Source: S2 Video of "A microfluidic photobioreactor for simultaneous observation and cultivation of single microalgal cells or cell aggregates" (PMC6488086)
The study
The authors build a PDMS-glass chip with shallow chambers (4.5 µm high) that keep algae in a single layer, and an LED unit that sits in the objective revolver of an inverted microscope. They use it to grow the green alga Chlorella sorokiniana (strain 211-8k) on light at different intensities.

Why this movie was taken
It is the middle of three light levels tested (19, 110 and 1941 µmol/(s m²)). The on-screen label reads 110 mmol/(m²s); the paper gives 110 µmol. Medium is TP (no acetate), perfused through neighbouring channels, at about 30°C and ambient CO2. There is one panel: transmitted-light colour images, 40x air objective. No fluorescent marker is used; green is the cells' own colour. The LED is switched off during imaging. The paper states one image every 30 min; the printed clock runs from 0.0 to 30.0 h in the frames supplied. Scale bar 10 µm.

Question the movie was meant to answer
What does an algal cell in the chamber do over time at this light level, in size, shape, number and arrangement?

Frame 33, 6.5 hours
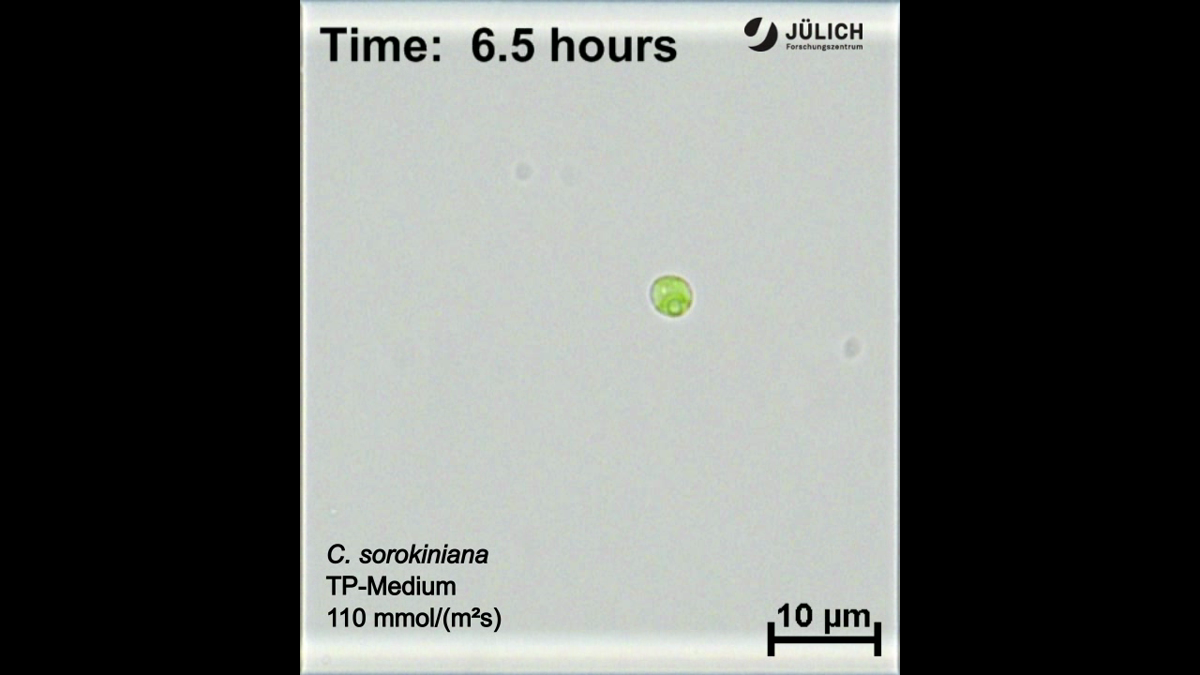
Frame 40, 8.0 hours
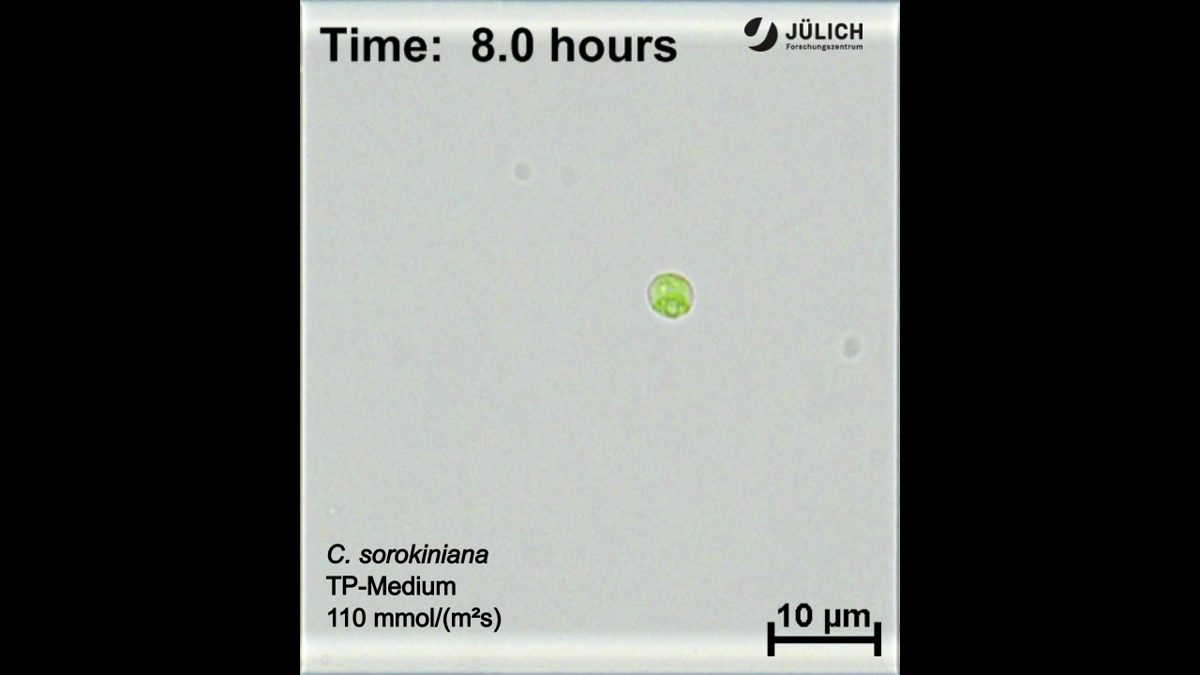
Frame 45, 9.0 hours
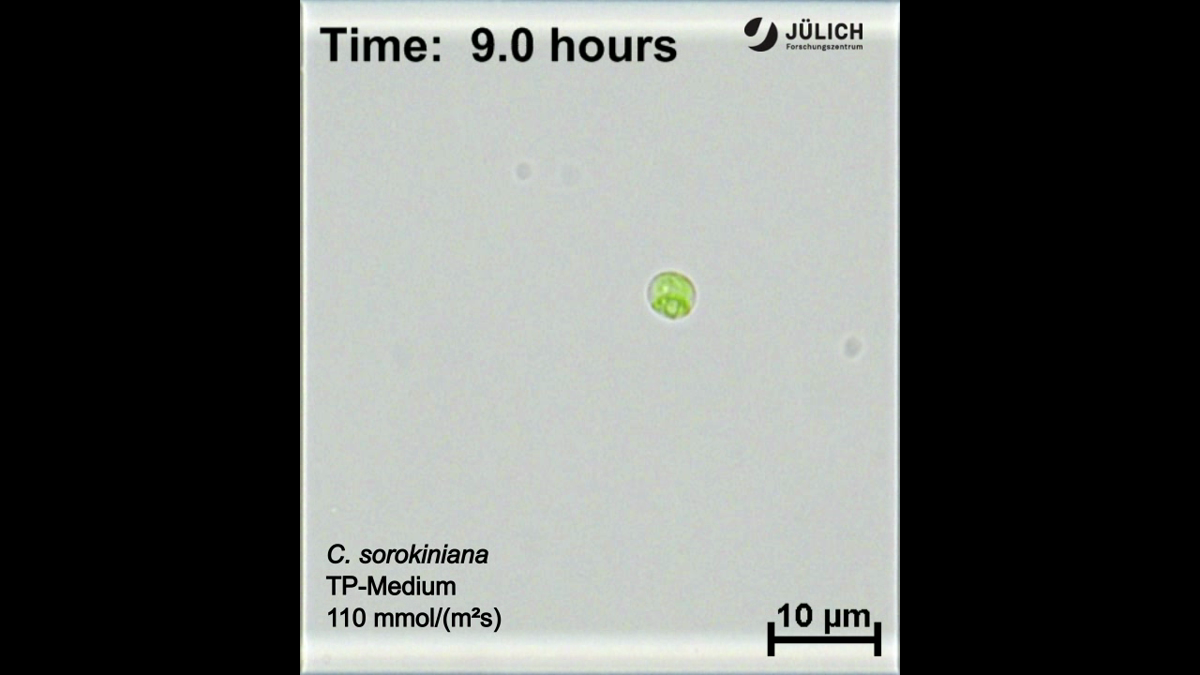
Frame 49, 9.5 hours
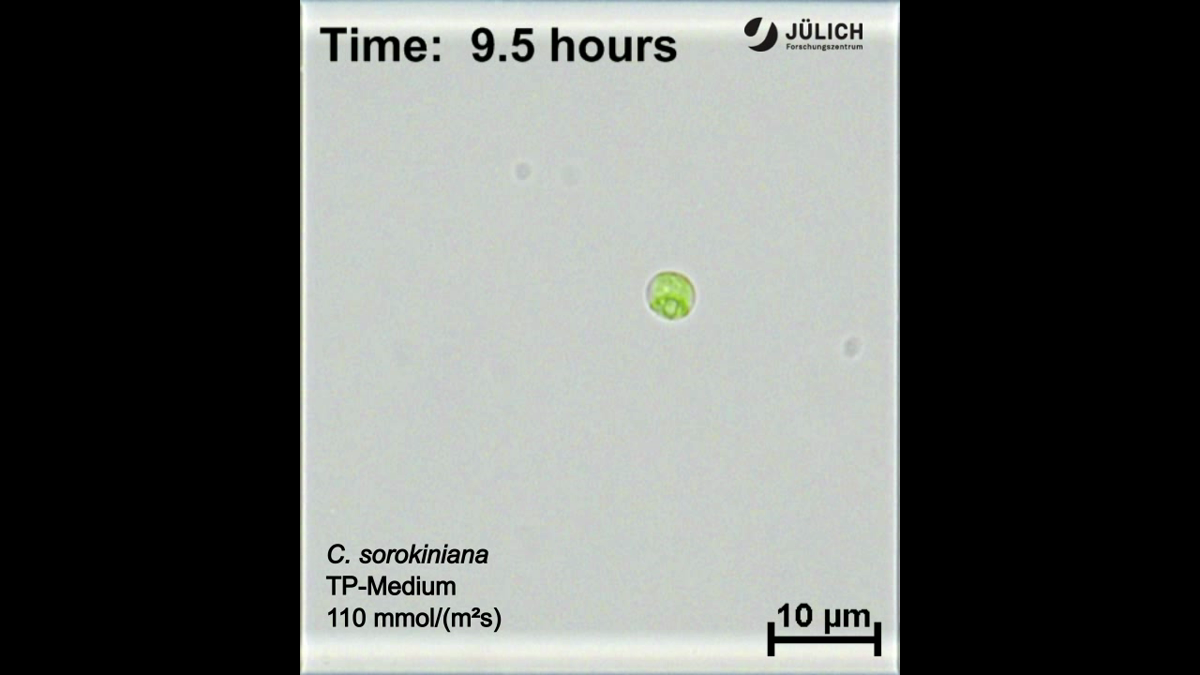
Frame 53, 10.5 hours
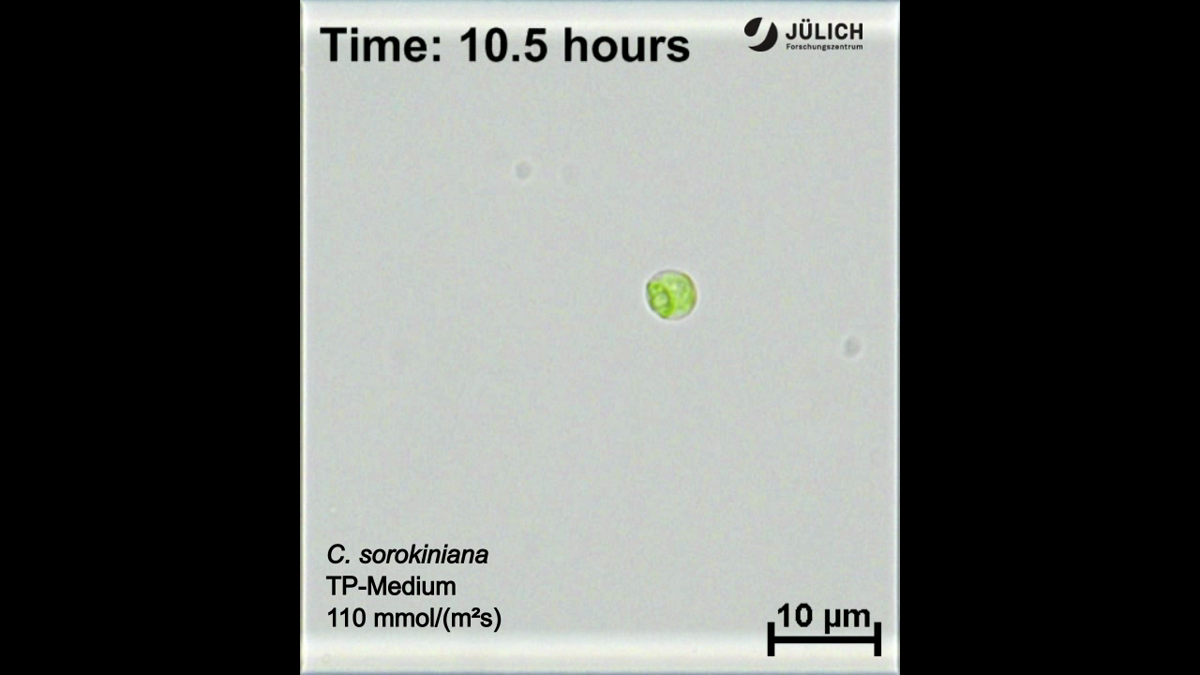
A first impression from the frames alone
Contents turn through about one revolution in one sense, in bursts, while the cell stays in place. Seen: the internal landmarks swing together around the periphery in steps (about 5.0-6.5, 9.5-10.0, 12.0-13.5 and 14.5-15.5 h), nearly always the same way, with pauses. The cell centre hardly moves. Large steps continue when the cell is 5.3-6.0 µm wide, above the nominal 4.5 µm chamber height, where it should touch floor and ceiling. Inference: flow strong enough to turn a non-motile cell would normally also shift it, and contact should resist turning. A protoplast turning inside a stationary wall is therefore a real alternative to whole-cell rotation. One daughter later turns a full circle in the opposite sense, which argues against one uniform flow.

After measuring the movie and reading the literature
Alga's contents turn; wall still in one cell
In one growing Chlorella cell the green contents slowly turned through about a full circle while the cell stayed in place; in a different, infected cell, bacteria stuck to the wall showed that the contents can turn while the wall does not, but this was not tested in the first cell.

What could not be tested comes first: the founder cell's wall bears no mark, so this movie cannot show whether the founder rolls as a whole or turns inside its wall, and nothing here tests the driving force.

What is seen is clear. Chlorella has no flagella, yet between 5 and 17 h the founder's pyrenoid, dense chloroplast lobe and clear gap move together round the cell, right to bottom to left to top to right. Image matching gives about 390 degrees clockwise, in steps of up to 62 degrees per half hour with near pauses; one of 24 steps is clearly backward. Before 5 h there was a slow 45-degree drift the other way. The centre moves no more than about 2 pixels and the dust does not turn.

After hatching, turning is uneven. One of 8 daughters turns a full circle, 460 degrees anticlockwise from 24 to 30 h; one turns about 100 degrees the same way; six stay within 42 degrees. One flow turning every cell does not fit this.

Wall or contents? The only real wall marks are in the contamination movie, S4: one infected cell in dim light. Six attached bacteria hold their angles to within about 6-8 degrees, with no common drift, while the contents turn 48 degrees past them, and about 105 degrees in all. Over half of that came before a bacterium was visible. So in 1 of 1 marked cells the contents turn against a still wall, though infection may make it unusual.

The turning daughter gives weaker support. Its whole outline matches a fixed wall in 56 of 56 frame pairs, but the signal lies mainly where it touches a neighbour. On the free side the fixed match is only 0.34 and wins 43 of 56, so contact might shape a rolling cell. In the founder the same outline test favoured turning with the contents (0.30 against 0.04), probably because the edge finder followed the pigment; I treat it as undecided.

I therefore give turning inside the wall about 85% in S4, 70% in the daughter and 60% in the founder. S1 and S3 suggest turning but are too sparsely sampled or poorly matched to count.

The paper never mentions turning; Fig 3B shows the landmark at different positions and Fig 4D the S4 cell, both without remark. The nearest opened paper describes protoplast rotation in dividing Astrephomene embryos. What remains new is turning in an interphase, non-motile coccoid alga, in a few cells, with cause unknown. Sizes depend on a scale bar that may not fit the stated chamber width.

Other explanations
(1) Whole-cell rotation by flow or bubble-disturbed flow (paper: chambers mainly diffusive, bubbles can distort flow). For: intermittent steps; founder wall unmarked. Against: no translation; one daughter turns the other way while six of 8 hardly turn; fixed rods in S4. Founder about 20%, daughter about 12%, S4 about 5%.
(2) Whole-cell rolling from growth or release of strain between floor, ceiling or neighbours. For: stepwise, squeezed, growing cell; the daughter's free side is only weakly fixed. Against: S4 rods, no displacement. Founder about 15%, daughter about 13%.
(3) Remodelling of a chloroplast lobe rather than rotation. For: shape changes; S4 match to the first frame falls to about 0.75; two daughter steps matched weakly in a check (0.45, 0.58), better with recentring in a check (0.75 or more). Against: patterns match at 0.9 or more after most large steps; one pyrenoid can be followed right round. About 5% for founder and daughter, 10% for S4.
(4) Infection effect in S4: contents displaced by a clear zone spreading from attached bacteria (PMC4913114). Against: 56 of about 105 deg came before a rod was visible. This would not undo the seen fact of turning against the wall but could stop it from applying to healthy cells; about 25%.
(5) Stage, frame or display artefact: excluded by dust, centre and neighbours.

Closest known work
Nearest opened: PMC5103382, Astrephomene daughter protoplasts rotate gradually during embryonic divisions. Same: green-algal protoplasts turn. Differs: flagellate colonial alga, during division, a step in building the colony. Left as new: turning of contents in an interphase, non-motile, walled coccoid alga, about one revolution in the founder and more in one daughter, and turning against wall marks in one infected cell.
PMC4913114 (opened passages): Vampirovibrio on Chlorella, clear zone spreading from attachment. Same: attached rods. Differs: no turning reported in passages read.
Openings only, not read: PMC6560780 and PMC3859500 (volvocine protoplast rotation/rotational asymmetry), PMC12086157 (Chara streaming past a fixed wall), PMC4853393 (chloroplast photorelocation).
From memory, untested: the Chlamydomonas protoplast turns within its wall before division.

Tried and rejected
Failed or discarded: founder segmentation in a check (took the whole panel); crops; daughter watershed in a check (redone for all eight); S4 segmentation at f67, f75, f77 in a check (redone with fixed centre). Founder outline orientation (7-70 deg) is not used, because the radial outline followed pigment, SD up to 0.12.
Against my reading: founder outline matched rotating-with-contents better (0.30 vs 0.04; fixed won only 22% of 236 pairs), which I read as pigment contamination by the clear gap but cannot prove; daughter free-side outline weak (43/56); six of 8 daughters nearly still; early founder drift of opposite sense; weak match at the 8-cell stage (0.37-0.39 at 19-19.5 h), so that is no firm zero-rotation control; whole-pattern wall correlation in S4 fell to 0.2-0.3 with false lags of 112 deg as new rods appeared, so individual rods were used.
S1: +366 deg net, mostly in 4 hourly steps at 7-11 h and then little net turning for more than 10 h; one step of 146 deg makes sense ambiguous. S3: up to about -200 deg, matches 0.37-0.82. Neither is counted. I did not test whether bursts exceed what a continuous random process would give.

